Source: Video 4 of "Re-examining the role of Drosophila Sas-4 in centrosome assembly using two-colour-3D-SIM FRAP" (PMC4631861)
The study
In living Drosophila syncytial embryos, which cycle rapidly between S- and M-phase without gap phases, the authors bleach fluorescent proteins at individual centrosomes and film the return of signal, to test whether proteins of the pericentriolar material (PCM) are recruited from the cytosol together with the centriole protein Sas-4.

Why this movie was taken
It is a two-colour FRAP experiment begun in M-phase and followed into the next S-phase. Left panel: Spd-2-GFP (a PCM-organising protein, Ubq promoter). Right panel: Sas-4-mCherry (a centriole protein, its own promoter, in a sas-4 mutant mother), same field. Both are shown in greyscale. A centrosome is bleached at t = 0 s. The printed clock runs from -30 s to 750 s, about 30 s per frame; the label and border show the phase (purple M-phase, orange S-phase). Spinning disk confocal, projections of 5 slices 0.5 µm apart. No scale bar is visible in the frames supplied.

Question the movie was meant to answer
After bleaching in M-phase, does each protein's signal return at the centrosome, when, and in which phase, and do the two behave alike?

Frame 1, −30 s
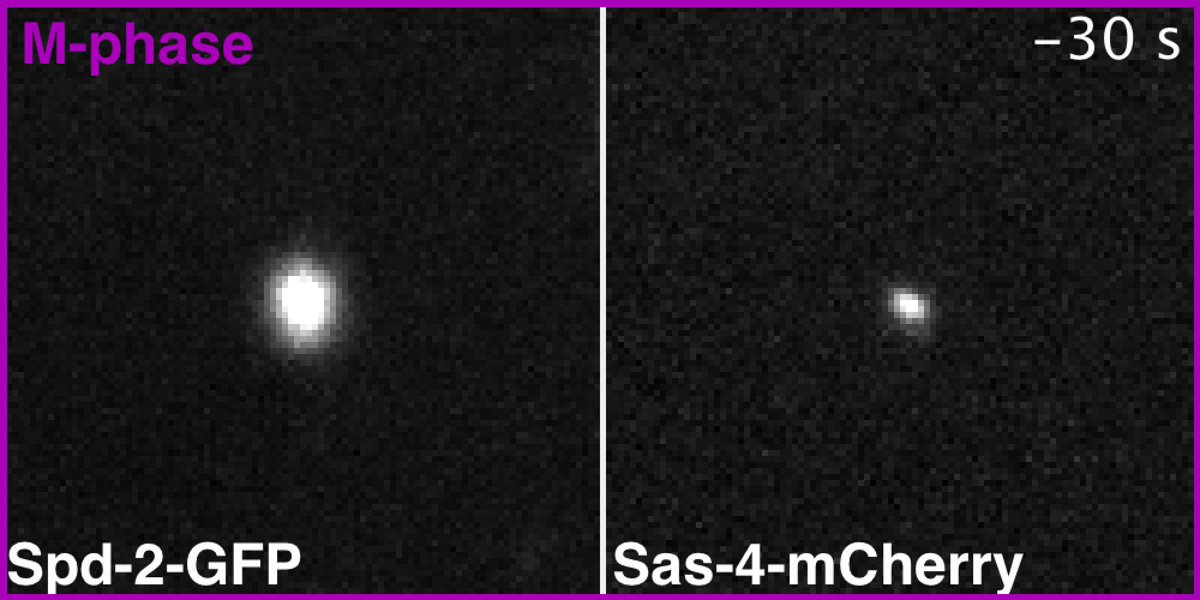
A mitotic centrosome in a syncytial fly embryo is carrying a full load of PCM around its centrioles. At its core sits a centriole, normally an engaged mother-daughter pair by this phase. Sas-4 helps build the centriole and links it to the PCM, while Spd-2 helps assemble the surrounding scaffold that recruits γ-tubulin complexes and other proteins for nucleating spindle microtubules. The embryo draws both proteins from a maternally loaded cytosolic pool. Earlier work shows that Spd-2 is added around the mother centriole and moves outward, so it turns over continually, whereas Sas-4 is thought to be held much more stably and incorporated mainly as new centrioles form in S-phase.

Bleaching will darken the resident molecules, so returning signal will report newly arrived ones. If Sas-4 carries PCM proteins in from the cytosol, the two signals should return together; independent recruitment would allow them to separate.

Before the bleach, Spd-2-GFP forms a broad, intense cloud with a fainter skirt, consistent with expanded mitotic PCM, although its centre looks saturated and hides any internal structure. Sas-4-mCherry is confined to a much smaller spot within the same region, as expected for centrioles. Its slight elongation could reflect an unresolved pair. This frame sets the baseline; it cannot reveal turnover.

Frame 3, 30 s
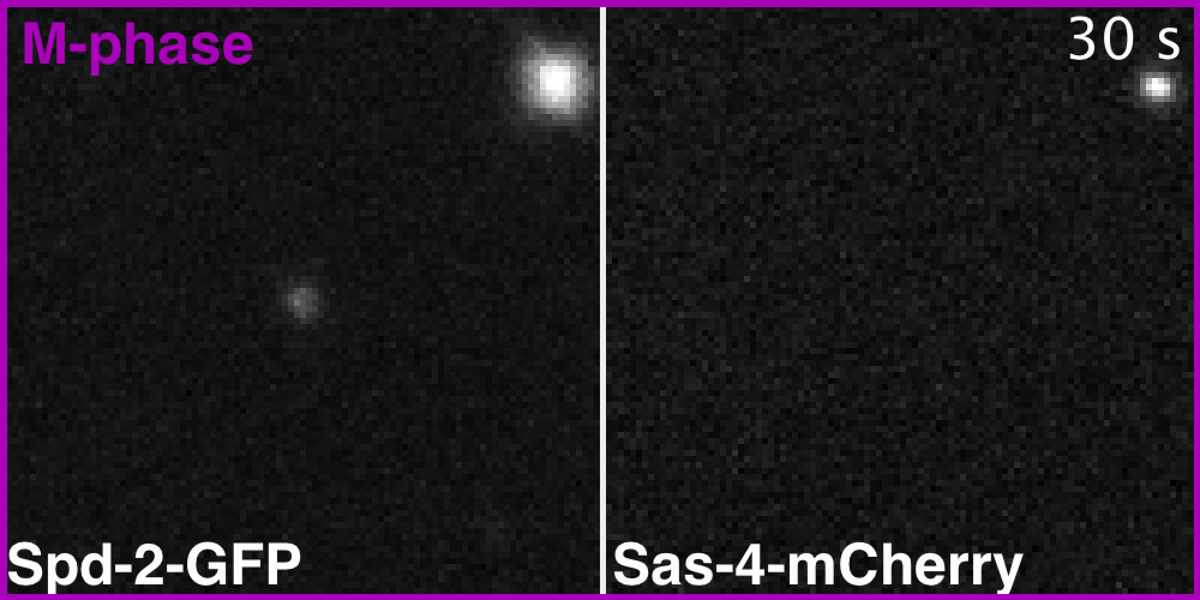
The centrosome is already taking up new Spd-2 while still in M-phase, with no detectable Sas-4 arriving alongside it. The bleach at 0 s erased both signals. By 30 s a faint Spd-2-GFP spot has reappeared at the same place, so fluorescent Spd-2 from the cytosol has probably exchanged into a PCM whose bleached molecules are still there but dark. The new spot is much smaller than the original cloud, which fits the earlier evidence that Spd-2 loads around the mother centriole and then spreads outward, although a dim signal would also look small.

Sas-4-mCherry remains at background, as expected if it is held stably in the centriole, but a small return could be lost in the noise. A neighbouring, unbleached centrosome that has come into view carries both proteins, so Sas-4 is still detectable under these imaging conditions. This first separation argues against obligatory co-delivery, but one early time point cannot settle it.

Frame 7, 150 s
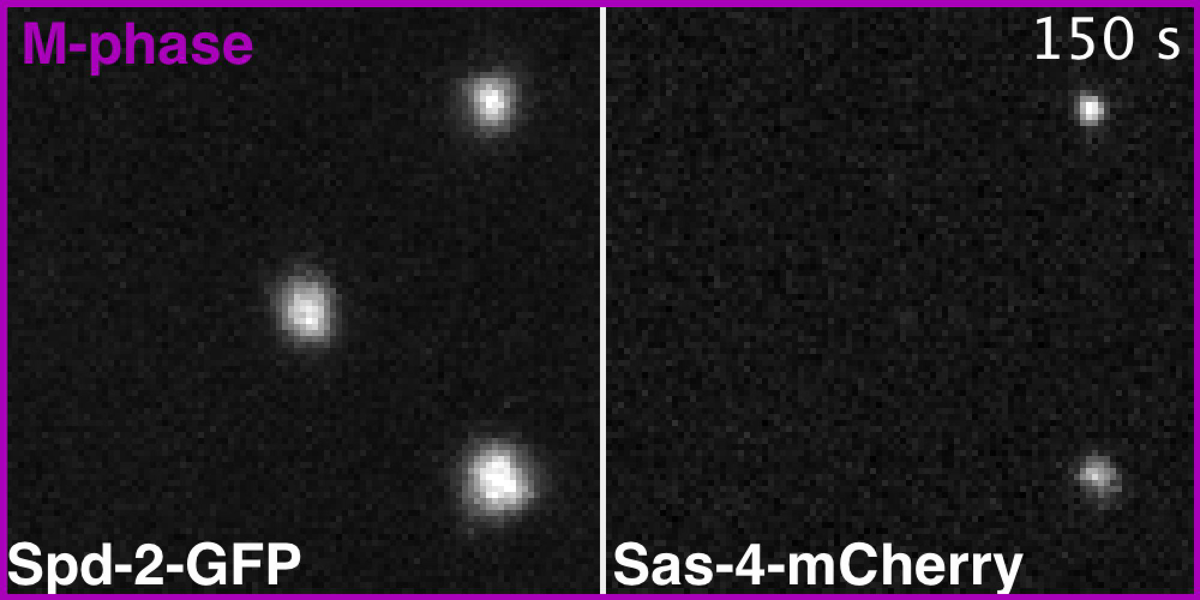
The bleached centrosome keeps loading Spd-2 through M-phase, while Sas-4 shows no clear return. Its Spd-2-GFP signal climbs at every time point and broadens from a faint dot to a cloud approaching its neighbours in size, so the PCM is probably replacing its dark Spd-2 with molecules from the cytosol over a couple of minutes. By 150 s the summed signal is at most about half the pre-bleach level. This sustained growth fits loading near the centriole followed by outward spread, but the images cannot resolve that path.

At the matching site Sas-4-mCherry shows only a faint hint at 120 and 150 s, about 6% of its pre-bleach peak and barely above noise, far behind Spd-2. The two unbleached neighbours still show clear Sas-4 spots, so the absence is not a general loss of detection. Substantial Spd-2 recruitment without comparable Sas-4 incorporation strengthens the case against stable co-delivery, though a Sas-4 carrier that unloads and leaves at once would escape this test.

The recovered Spd-2 cloud is slightly oval, but no more so than before the bleach, so it gives no sign yet of centriole separation.

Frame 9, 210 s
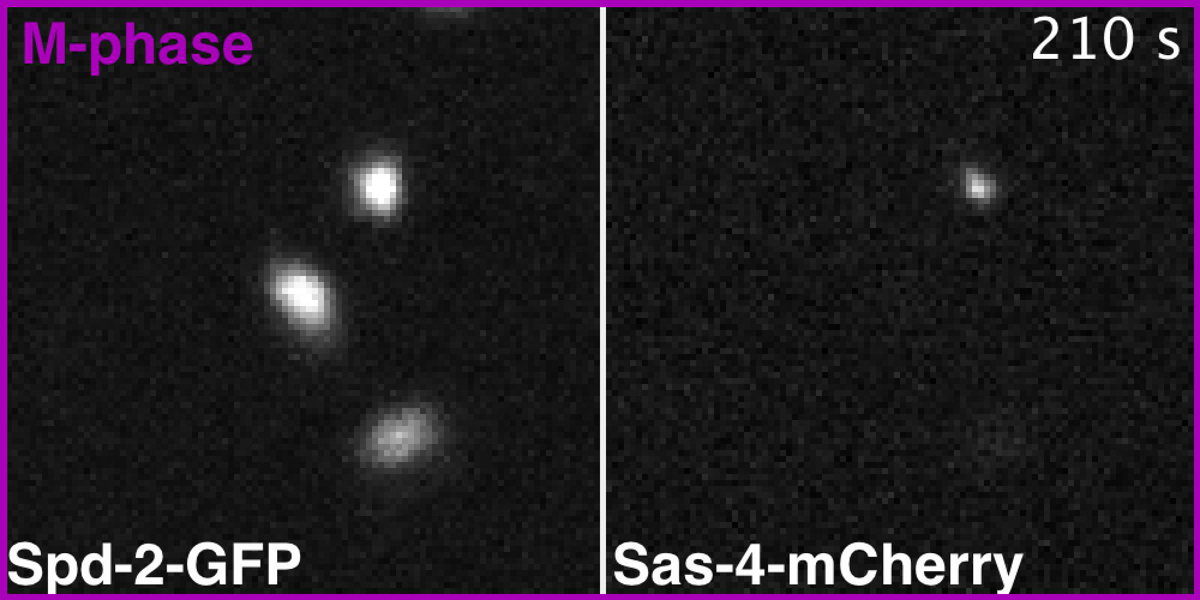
The bleached centrosome goes on taking up Spd-2 late in M-phase, still without convincing Sas-4. Its Spd-2-GFP now forms a saturated core about as bright as the upper neighbour's, so continued exchange with the cytosol has probably replaced much of the dark Spd-2. The faint Sas-4 hint does not build: it is a weak haze at 180 s and is indistinguishable from noise at 210 s, although the in-focus Spd-2 cloud shows that the centrosome has not left the imaged volume.

The Spd-2 cloud has become clearly elongated by 210 s, about 1.5 times as long as wide, where it was nearly round at 180 s. PCM is known to stretch as centriole pairs disengage and separate late in mitosis, but no two distinct centres are visible yet. Both neighbours move closer, mostly after 180 s, perhaps because elongating anaphase or telophase spindles push their poles together.

The lower neighbour dims in both channels and almost loses its Sas-4 spot. It has probably moved out of focus rather than shed both proteins, leaving the upper neighbour as the reliable Sas-4 control.

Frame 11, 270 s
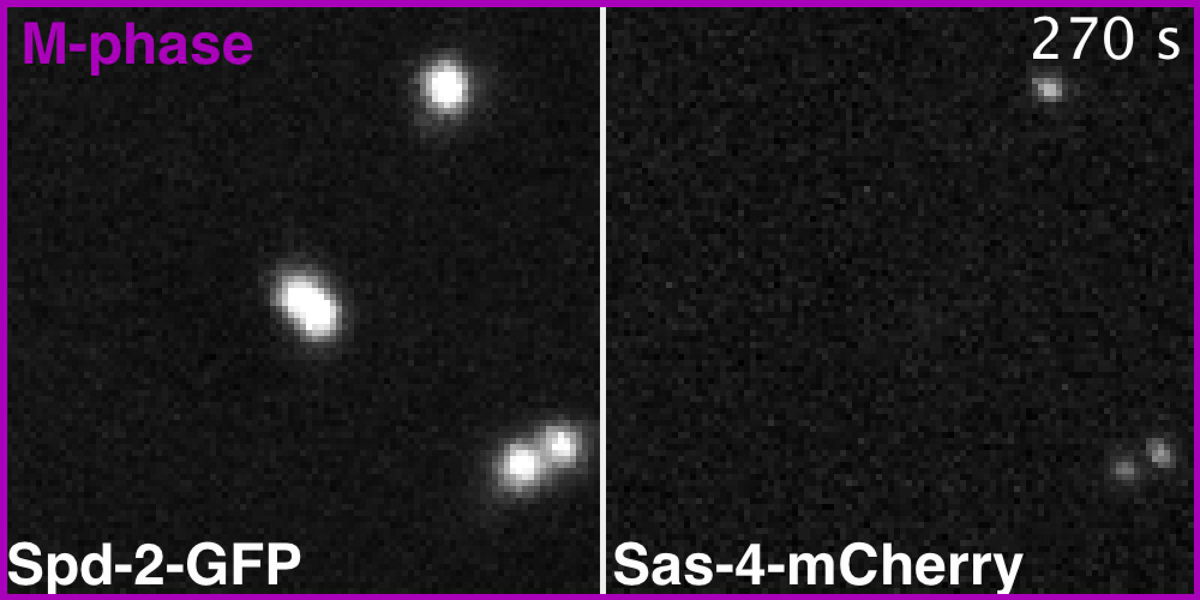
The neighbouring lower centrosome is splitting as mitosis ends: by 240 s it has two Sas-4 spots, each beneath its own Spd-2 focus, and by 270 s the foci are farther apart. Its mother and daughter centrioles have probably disengaged, with each now organising PCM. Its return in both channels supports the earlier view that it had only left focus; the upper neighbour does the same at 240 s, so it was not a perfectly steady control.

The bleached centrosome seems to follow the same path, its bright Spd-2 cloud now faintly two-lobed. Sas-4 remains undetectable there while single centrioles next door are visible, so its probable two centrioles are holding dark Sas-4 without measurable replacement. Spd-2 has thus been replenished through the rest of M-phase without matching Sas-4 incorporation.

Both neighbours reverse their approach and move away, perhaps through cytoplasmic movements or nuclear rearrangement at mitotic exit.

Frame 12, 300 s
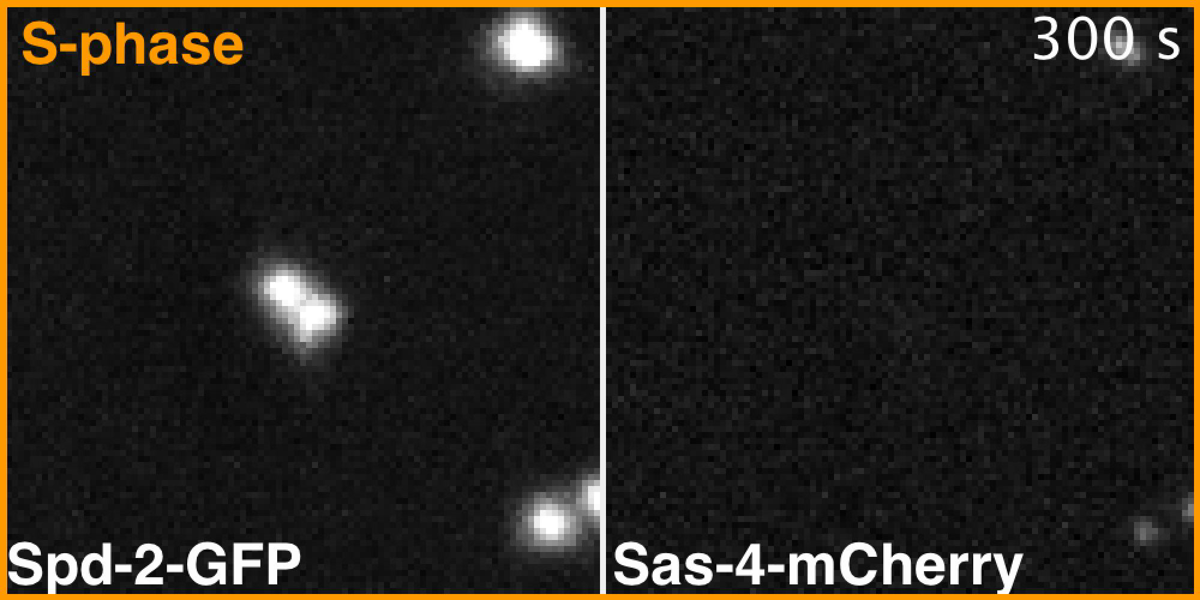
The bleached centrosome enters S-phase by dividing into two: its Spd-2 cloud, only faintly two-lobed before, is now two bright foci that still touch. This confirms the suspected split. Each focus probably surrounds one of the disengaged centrioles, so the former daughter can now organise PCM too. Their Spd-2-GFP must be largely post-bleach material. The short tail on one focus may be scaffold being stretched or shed, but one frame cannot tell.

Sas-4-mCherry is still undetectable beneath both foci, while the lower neighbour keeps its Sas-4 spots, one now at the field edge. Two centres have therefore loaded Spd-2 without detectable new Sas-4, further weakening the idea that the proteins arrive as a stable complex. The decisive window for Sas-4 opens now, because earlier work places its incorporation in S-phase, when each centriole starts building a new daughter.

Both neighbours move still farther away, probably as the cytoplasm and nuclei rearrange after mitosis.

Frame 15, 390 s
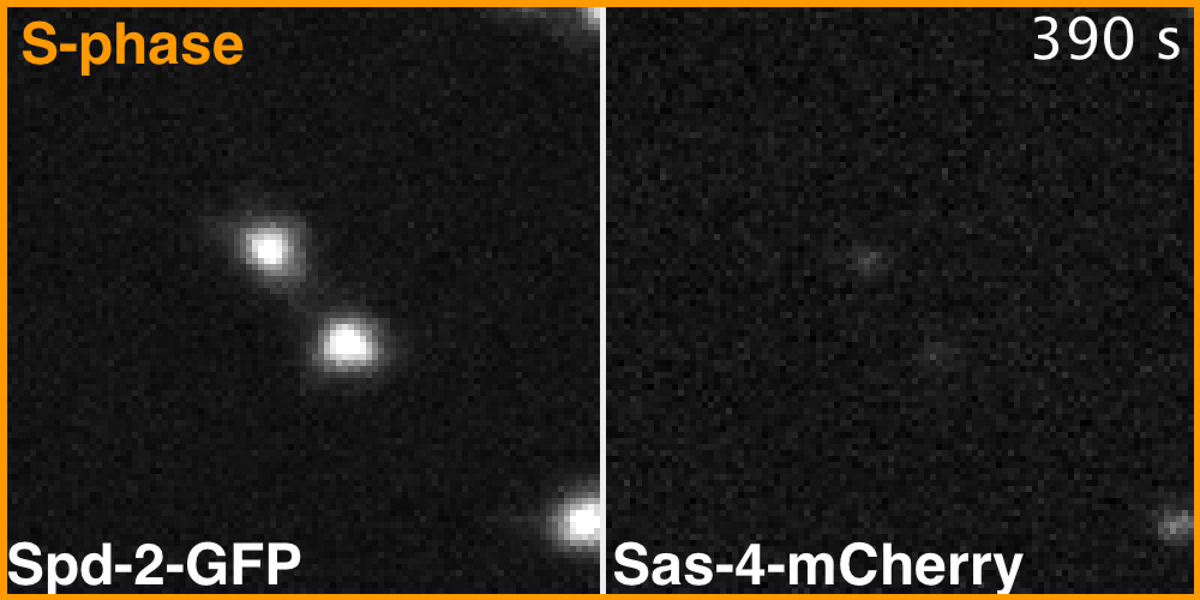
The two new centrosomes begin incorporating fresh Sas-4 in S-phase, about six minutes after the bleach. Sas-4-mCherry first rises above noise near both Spd-2 foci at 360 s, more securely at one than the other, and forms two small, distinct spots by 390 s. Each disengaged centriole is probably starting a new daughter, since Sas-4 is known to join daughters as they assemble in S-phase (PMC4918730), while its own Sas-4 stays dark; that would explain why the spots remain fainter than the neighbour's. A change of focus is unlikely, since both Spd-2 foci were already sharp and bright. One Sas-4 spot is stronger, perhaps because its daughter started earlier or is better focused.

Spd-2 had been loading since 30 s, so the two proteins follow different timetables, hard to reconcile with obligatory co-delivery. Summed Spd-2-GFP at the pair changes by only a few percent from 330 to 390 s, so no marked burst of Spd-2 accompanies the arrival of Sas-4, although clipped cores could hide a small one.

The two centrosomes also separate steadily, nearly tripling their spacing since 300 s. Microtubule motors and the cortex probably drive them around the nucleus toward the future spindle poles. Short PCM tails extend from one of them and from the unbleached lower neighbour at 390 s.

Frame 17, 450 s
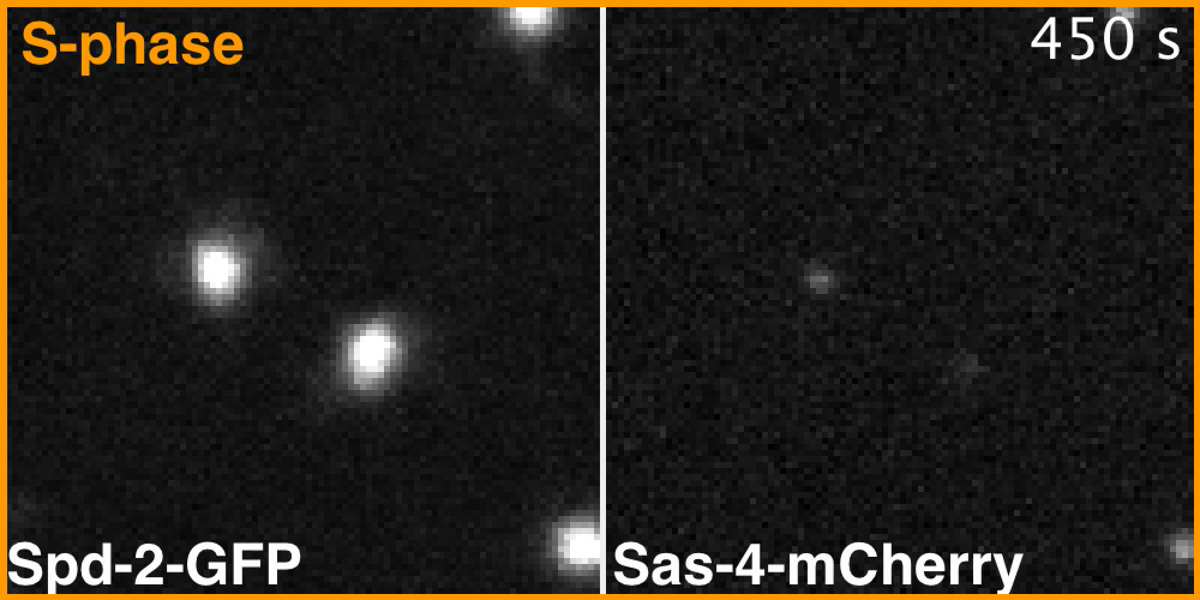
Both new centrosomes keep their fresh Sas-4 through this part of S-phase, supporting the earlier reading that it is being incorporated and is not noise. Each Sas-4-mCherry spot stays beneath its own Spd-2 focus as the foci move. One spot brightens by more than half while its partner barely changes, so the inequality seen at 390 s widens. Their daughter centrioles may be at different stages of assembly, or a small depth difference may weaken one spot; the bright Spd-2 at both sites cannot exclude this, because the PCM is much larger than the centriole.

Both centrosomes also enlarge their PCM: summed Spd-2-GFP at the pair rises by at least 15–20% after 390 s and the bright clouds widen. Fly embryo centrosomes are known to build Spd-2 during S-phase in preparation for mitosis (PMC9156973), so this is probably growth added to continuing exchange, which one bleached pair cannot separate. An unbleached neighbour shows a short PCM extension with a faint speck beyond it at 450 s.

The centrosomes move about 40% farther apart, at a fairly steady pace, and the line joining them swings round. This fits continued migration around a nucleus, probably driven by microtubule motors, though the nucleus itself is unlabelled.

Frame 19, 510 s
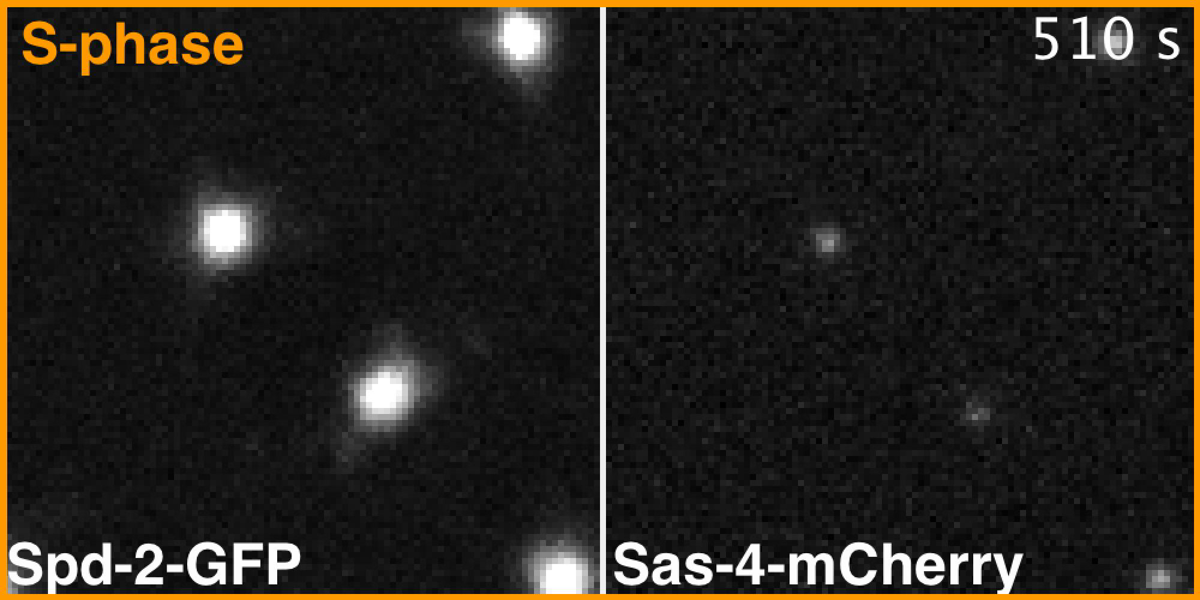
Both new centrosomes take up more Sas-4 as S-phase proceeds, and the weaker one is now easier to see. Its Sas-4-mCherry is a small, distinct spot at 480 and 510 s, nearly twice as bright as at 450 s, still beneath its Spd-2 focus and about half as bright as its partner, which also gains some 40%. Gradual addition to growing daughter centrioles is likely, because both spots rise over successive frames, although better focus could contribute.

Spd-2-GFP also increases a little at the pair, while the weaker centrosome's edge becomes ragged: its PCM extends wedge-like projections at 480 s and a tail at 510 s. Similar PCM flares are known in fly embryos, where outer scaffold moves out along microtubules and breaks away (PMC4542290), so the 300 s tail may have been an early example.

The pair moves about 30% farther apart, faster after 480 s, in opposite directions. This rules out simple drift and fits active migration around the nucleus.

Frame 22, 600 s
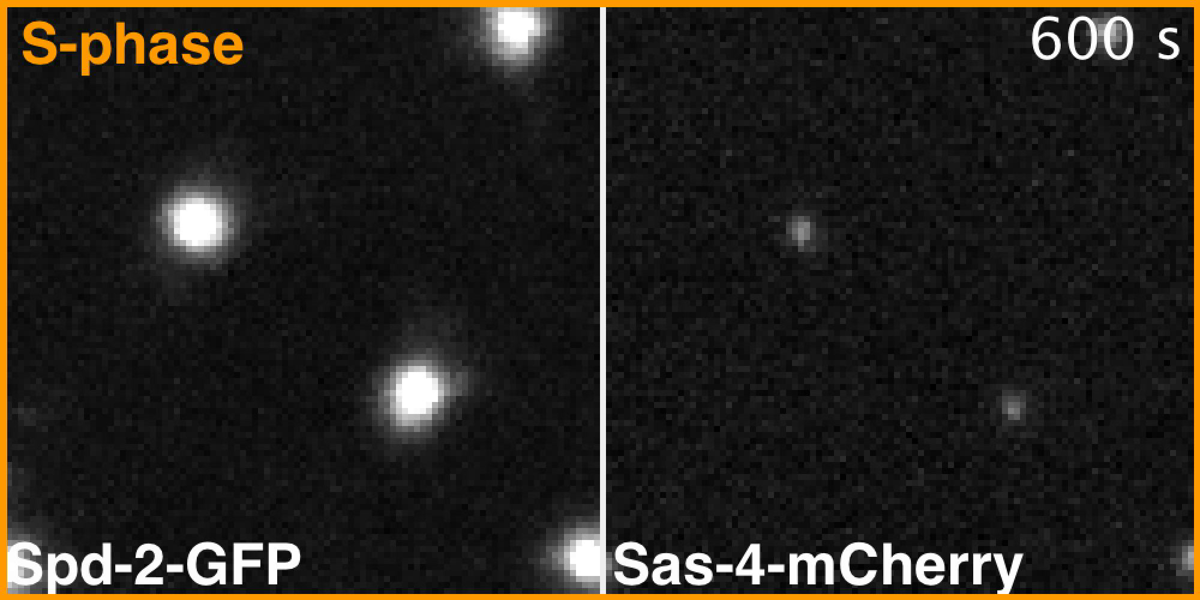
Both new centrosomes retain their fresh Sas-4 further into S-phase and become more alike. The weaker Sas-4-mCherry spot, still dim at 540 s, is more compact and distinct at 570 and 600 s, reaching roughly three-quarters of its partner, which stays roughly steady. Continued addition to a lagging daughter centriole would explain this, although better focus could too. The lower neighbour is now cut off by the field edge, so it no longer gives a clean Sas-4 comparison.

Spd-2-GFP keeps rising, by about 10% at the pair despite saturated cores, so the PCM goes on enlarging while its edge remodels. The weaker centrosome has lost its 510 s tail by 540 s, when a faint speck lies farther out along the same line, possibly a shed fragment. Its partner extends a similar flare at 540 s that then fades. The unbleached upper neighbour also puts out a faint tail at 570 s, so bleaching does not cause these brief flares.

The pair moves roughly 20% farther apart, fastest between 540 and 570 s, consistent with continued migration around the nucleus.

